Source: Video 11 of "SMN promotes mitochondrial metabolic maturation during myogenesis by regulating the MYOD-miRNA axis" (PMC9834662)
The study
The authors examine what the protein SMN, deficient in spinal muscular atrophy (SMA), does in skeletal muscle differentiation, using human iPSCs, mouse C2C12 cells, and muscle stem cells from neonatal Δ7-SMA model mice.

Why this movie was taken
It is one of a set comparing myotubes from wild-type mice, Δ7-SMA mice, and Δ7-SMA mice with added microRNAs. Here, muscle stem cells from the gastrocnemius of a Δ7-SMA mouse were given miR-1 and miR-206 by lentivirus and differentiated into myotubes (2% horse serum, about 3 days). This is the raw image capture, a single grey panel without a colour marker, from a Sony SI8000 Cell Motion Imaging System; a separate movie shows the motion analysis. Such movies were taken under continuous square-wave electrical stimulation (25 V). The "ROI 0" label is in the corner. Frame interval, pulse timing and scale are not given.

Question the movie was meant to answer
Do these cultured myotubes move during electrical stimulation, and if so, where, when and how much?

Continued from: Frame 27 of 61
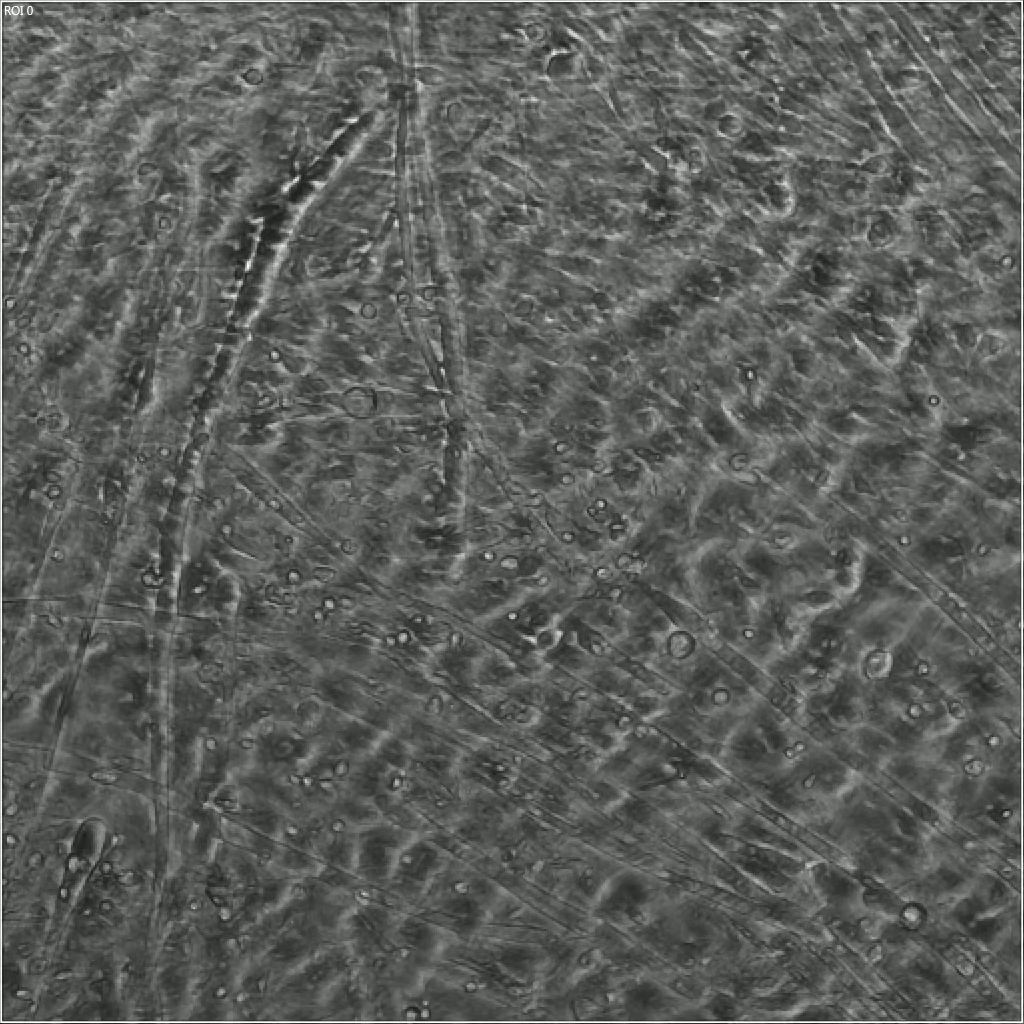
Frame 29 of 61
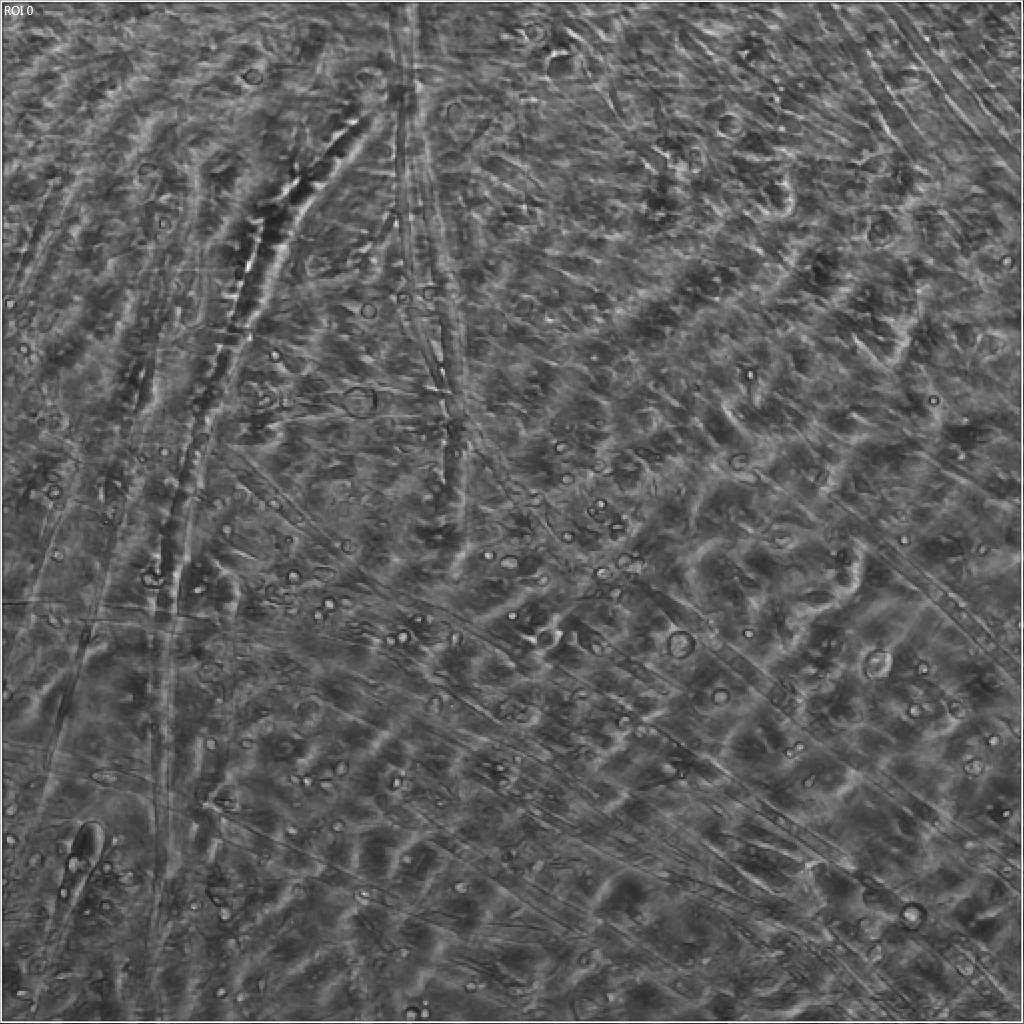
The curved myotube contracts a second time. After one more resting frame, its upper end moves abruptly down the axis, away from the long bundle, and in the latest frame it has already covered about half the distance of the first pull. The lower part of the tube shifts toward the inside of its curve at the same time.

The response is again shared. The lower end of the long bundle starts up toward the bundle's middle, the blunt-ended tube at the lower left moves down its own length, and flatter cells beside the curved tube shift slightly with it. The softer look of this region is partly this movement. The upper-right tubes stay still.

This pull begins about sixteen frames after the first. Repetition in the same direction by the same cells shows that relaxation left them able to respond again, with the calcium store refilled enough for another release. Together with the common onset it points to pacing, though two beats cannot establish a rhythm.

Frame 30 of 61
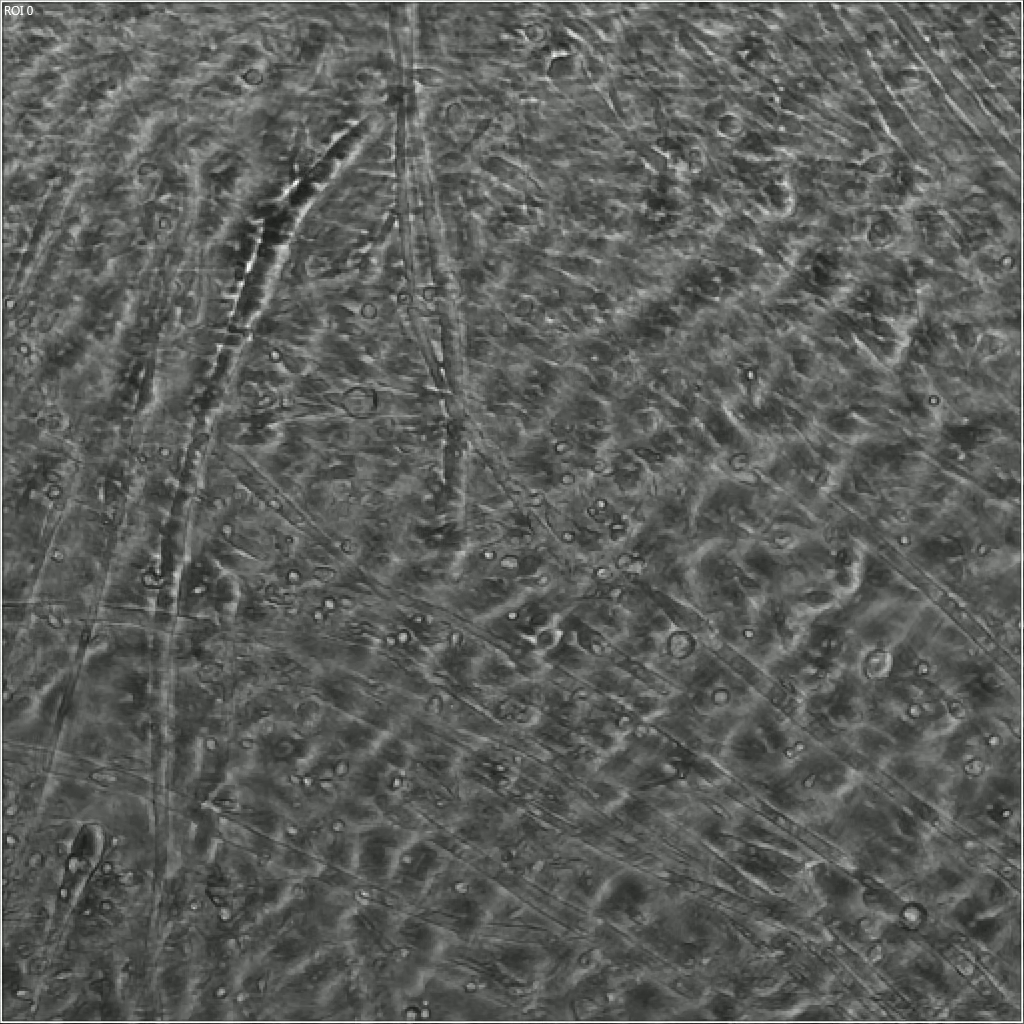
The second contraction is still building. In this single frame step the curved myotube's upper end moves about as far again down its axis, away from the long bundle, and the dark body by the spur closes up, so the upper stretch goes on shortening. The lower end of the long bundle draws up by a similar further step, and the blunt-ended tube at the lower left moves a little more.

The upper end has nearly reached the distance it covered in the first pull. A rise spread over two or three frames fits calcium being released and cross-bridges being recruited quickly. The similar path and size suggest that the same stretch of tube is activated to the same degree each time, without sign of fatigue so far. The upper-right tubes again do not take part, so coupling, maturity or attachment differs among the tubes.

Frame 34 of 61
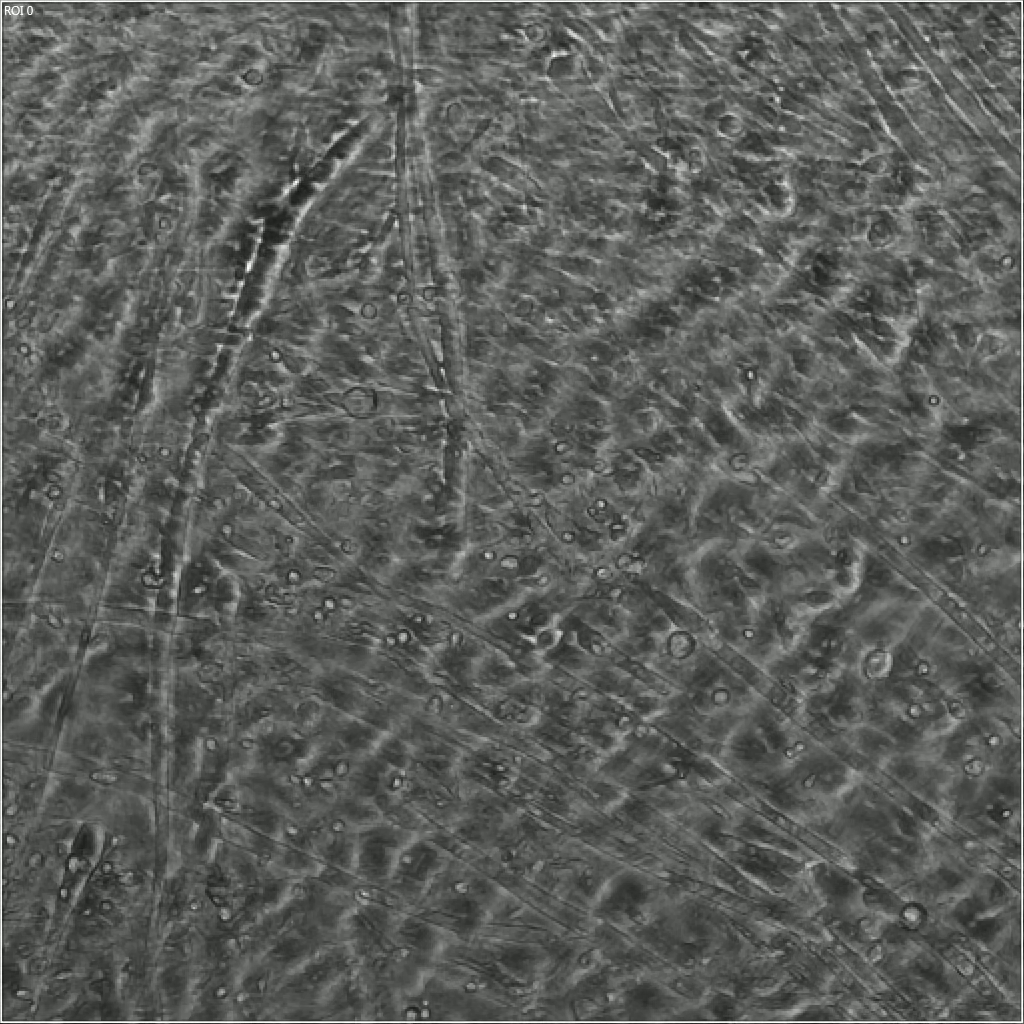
The second contraction peaks and begins to reverse. The curved myotube's upper end moves a last small step away from the long bundle, stays there for about three frames, and in the latest frame has started back. Its peak distance equals that of the first contraction, so the beat repeats at full size.

The lower structures let go sooner. By the latest frame the blunt-ended tube at the lower left and the lower end of the long bundle have returned about half way, and the lower part of the curved tube somewhat less. The changing look of the blunt-ended tube belongs to this return and is contractile after all. One slender tube in the lower half again shifts very slightly near the peak. The same order, lower structures first and upper end last, was seen in the previous beat, so it is a property of these cells and not a flicker; slower calcium clearance or softer attachment of the upper end could each explain it.

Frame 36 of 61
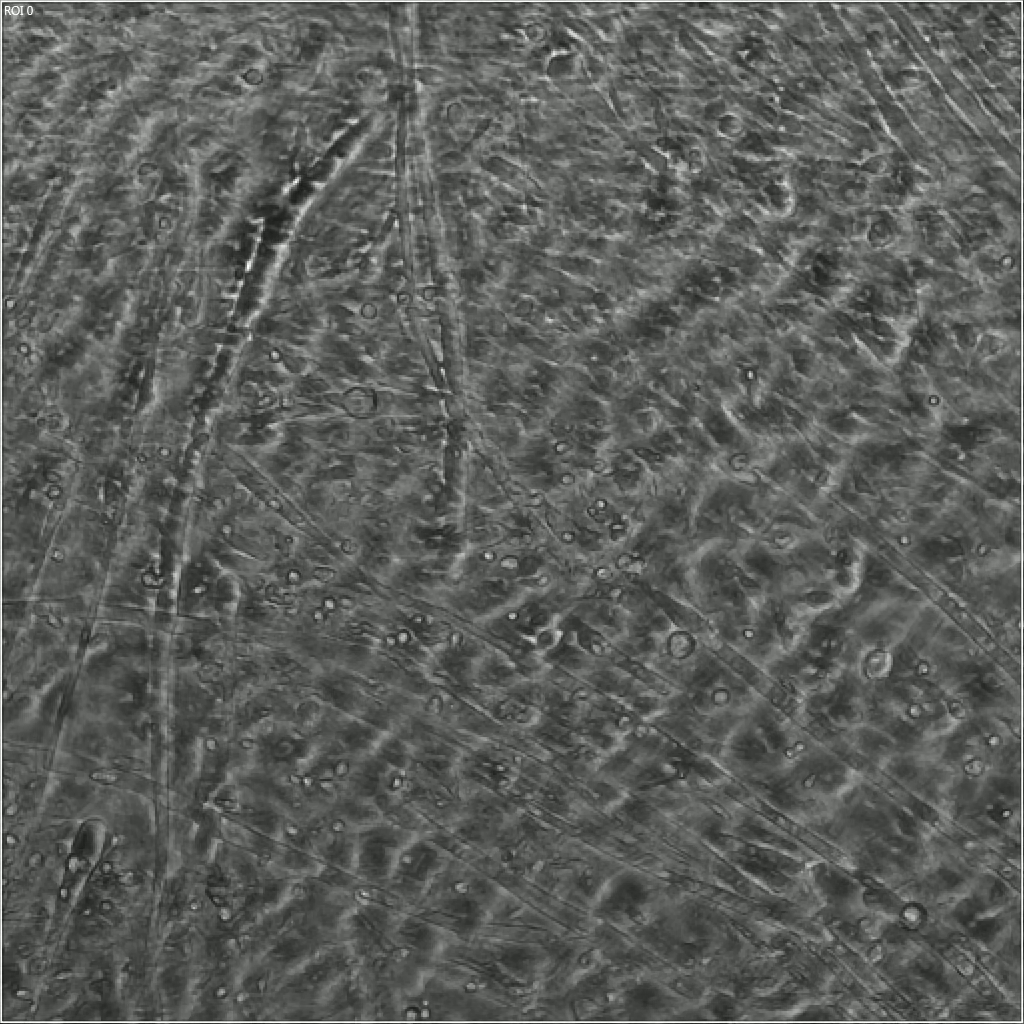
The curved myotube is relaxing from its second contraction. Its upper end slides back up the axis toward the long bundle and has recovered more than half of its displacement by the latest frame, while the dark body between spur and thickening opens up again. That local opening is the visible sign of the upper stretch lengthening as cross-bridges detach.

The lower end of the long bundle and the blunt-ended tube at the lower left are almost back at rest, ahead of the curved tube's upper end as in the previous beat. The tube's lower part is close behind them. A second return over the same path shows that the relaxation is repeatable, so calcium reuptake, presumably by SERCA, is working well enough to unload these tubes between beats. The tubes at the upper right remain uninvolved.

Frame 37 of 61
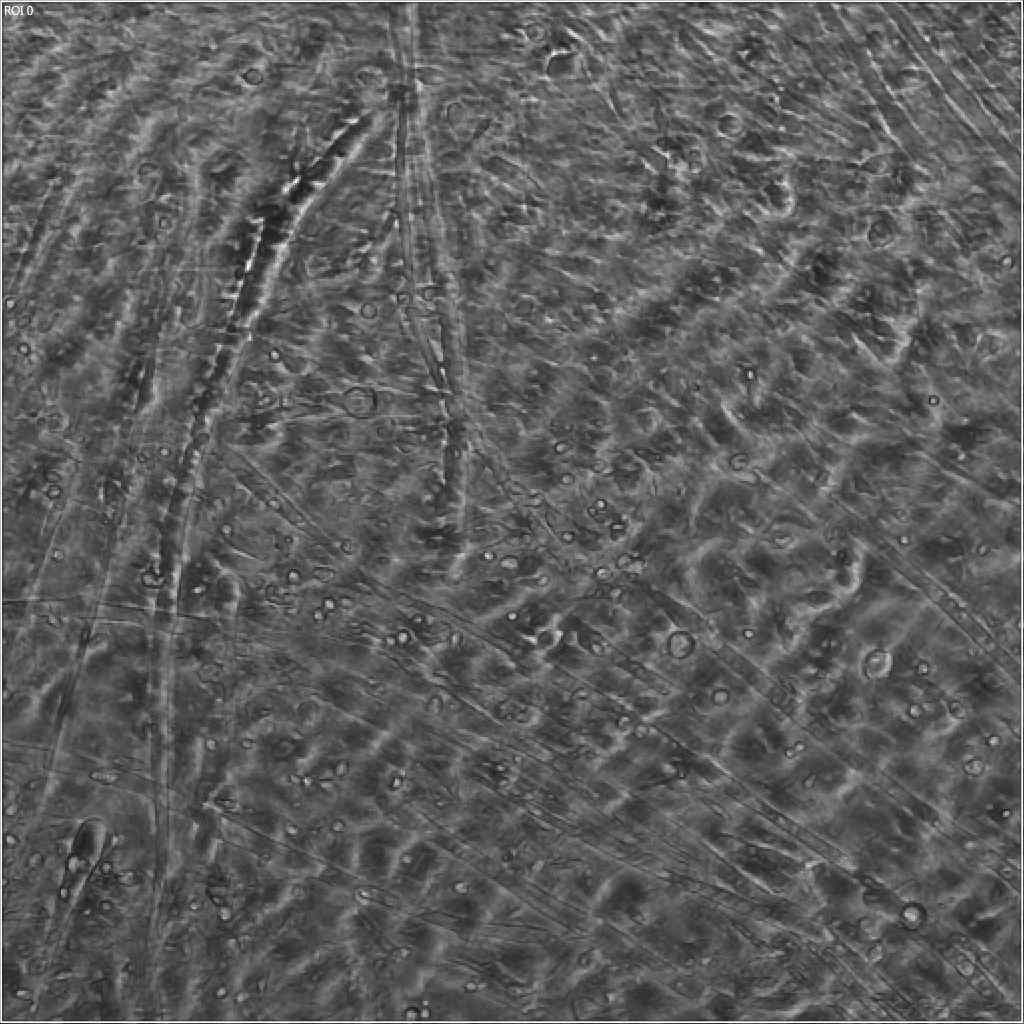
The curved myotube goes on relaxing. Over this single frame step its upper end moves a further small distance back toward the long bundle, leaving about a fifth of the contraction still to be undone, and the dark body by the spur remains open. Each step back is now smaller than the last, as expected when tension decays smoothly with falling calcium instead of being released all at once.

The lower end of the long bundle, the blunt-ended tube and the lower part of the curved tube have reached rest, so only the upper end is still moving. The step is small, but it continues the same direction over several frames, which separates it from image flicker.

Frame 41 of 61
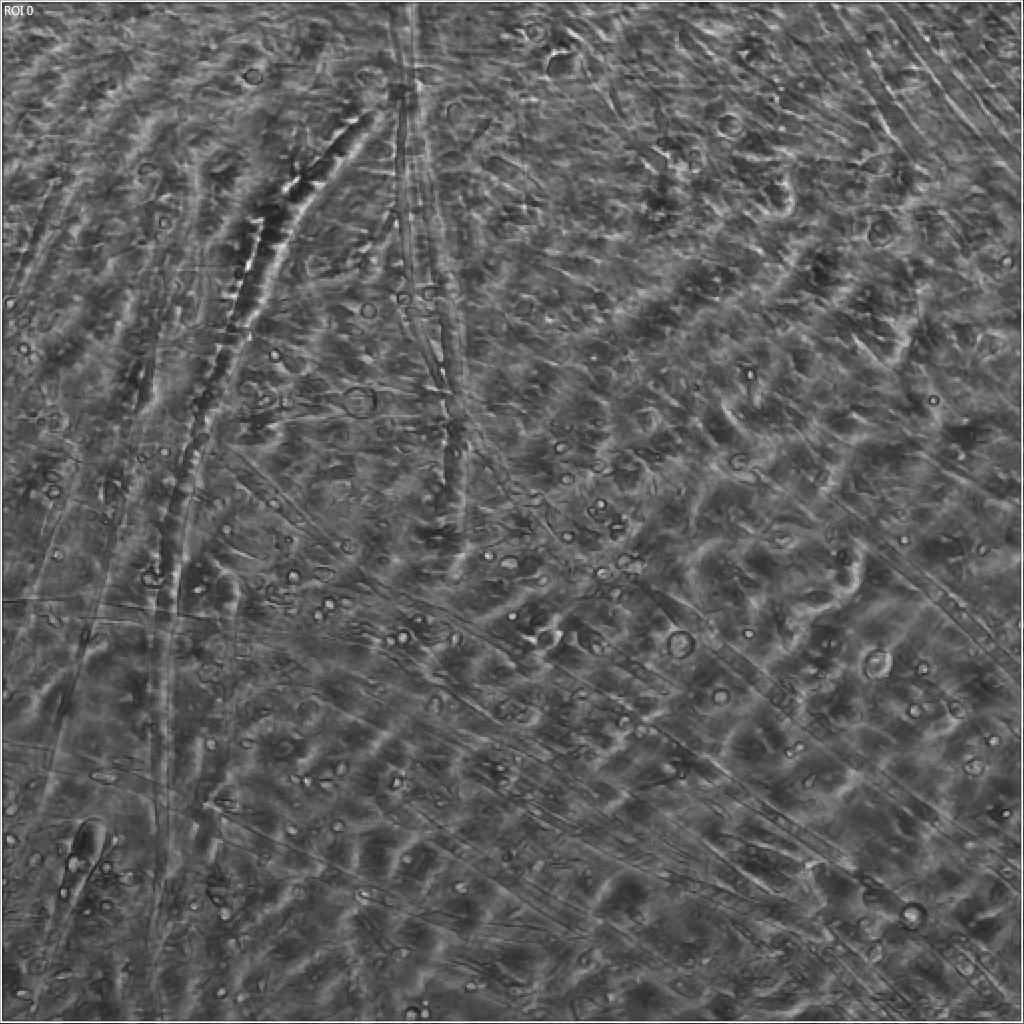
The curved myotube finishes its second relaxation and rests. Its upper end covers the last small distance toward the long bundle in the first two frame steps and then stays still, with spur and dark thickening back in the places they held before the beat. Two full contraction-relaxation cycles are now complete, with similar size and similar return.

The bundle, the blunt-ended tube and the flatter cells are at rest too. The shared pause fits calcium stored again in the sarcoplasmic reticulum and a tube ready for the next activation. Because each beat has ended where it began, neither gradual slip of an attachment nor a growing contracture is visible. If the beats are paced, the next should come about sixteen or seventeen frames after the second began.

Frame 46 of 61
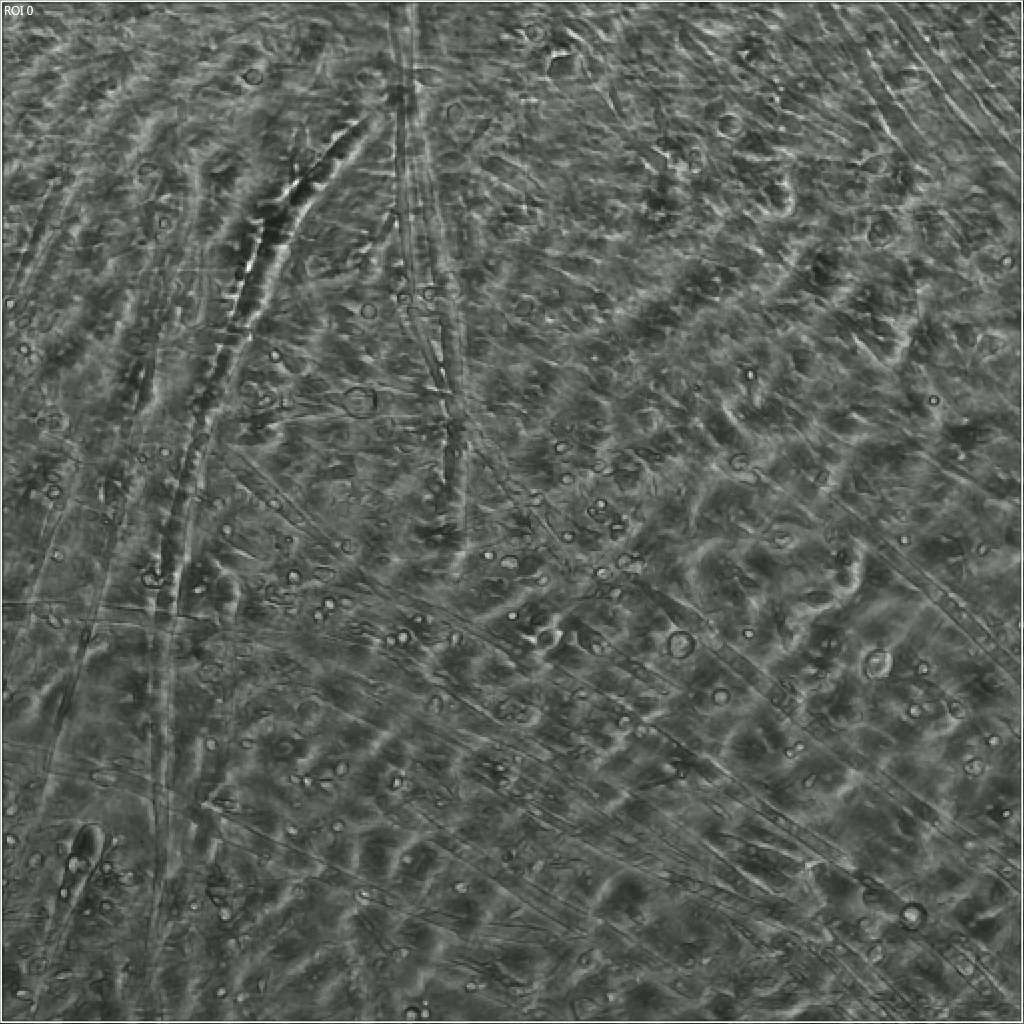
The curved myotube contracts for the third time. It rests through most of the interval, and then within a single frame step its upper end draws back from the long bundle by about four fifths of a full beat, and the dark body by the spur closes up. The upper stretch shortens toward a lower part that itself shifts sideways toward the inside of the curve.

The lower end of the long bundle draws up and the blunt-ended tube at the lower left moves down its length in the same step, and flatter cells near the curved tube shift slightly with it. The upper-right tubes do not move.

This onset comes seventeen frames after the second, close to the interval between the first two. Near-equal intervals with a common onset in separated cells make paced activation the likely cause; spontaneous beating would need these cells to be coupled and regular, and pulse times are still not given.

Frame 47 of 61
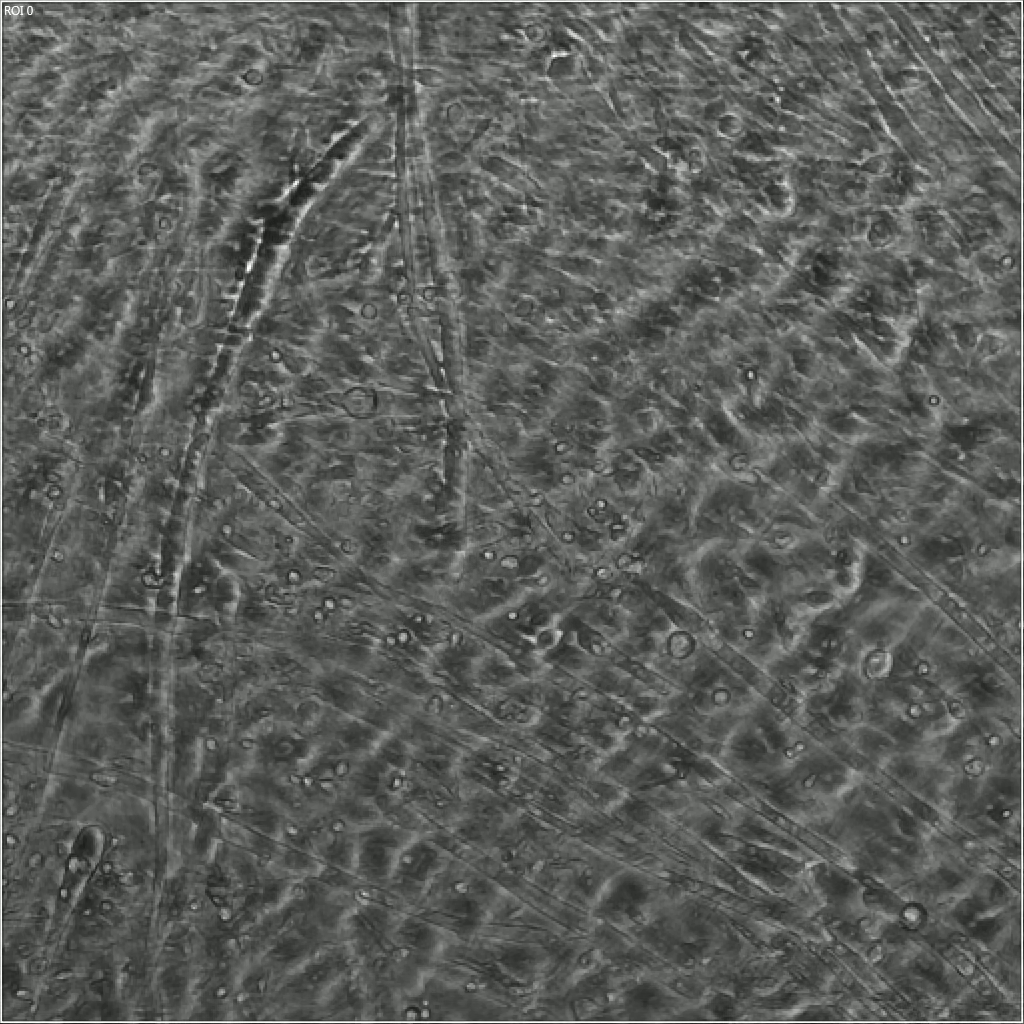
The third contraction reaches its peak. In this frame step the curved myotube's upper end moves a little farther from the long bundle, to the same distance as in the two earlier beats, and the dark body by the spur stays closed. The lower end of the long bundle and the blunt-ended tube at the lower left also move further in their own directions.

The rise is again over within about two frames. Equal peaks on successive beats suggest that each activation releases enough calcium to recruit a similar share of cross-bridges, or that the tube's attachments set the same limit each time; movement alone cannot separate these. One slender tube in the lower half again makes a barely visible shift at this point, slightly after the curved tube.

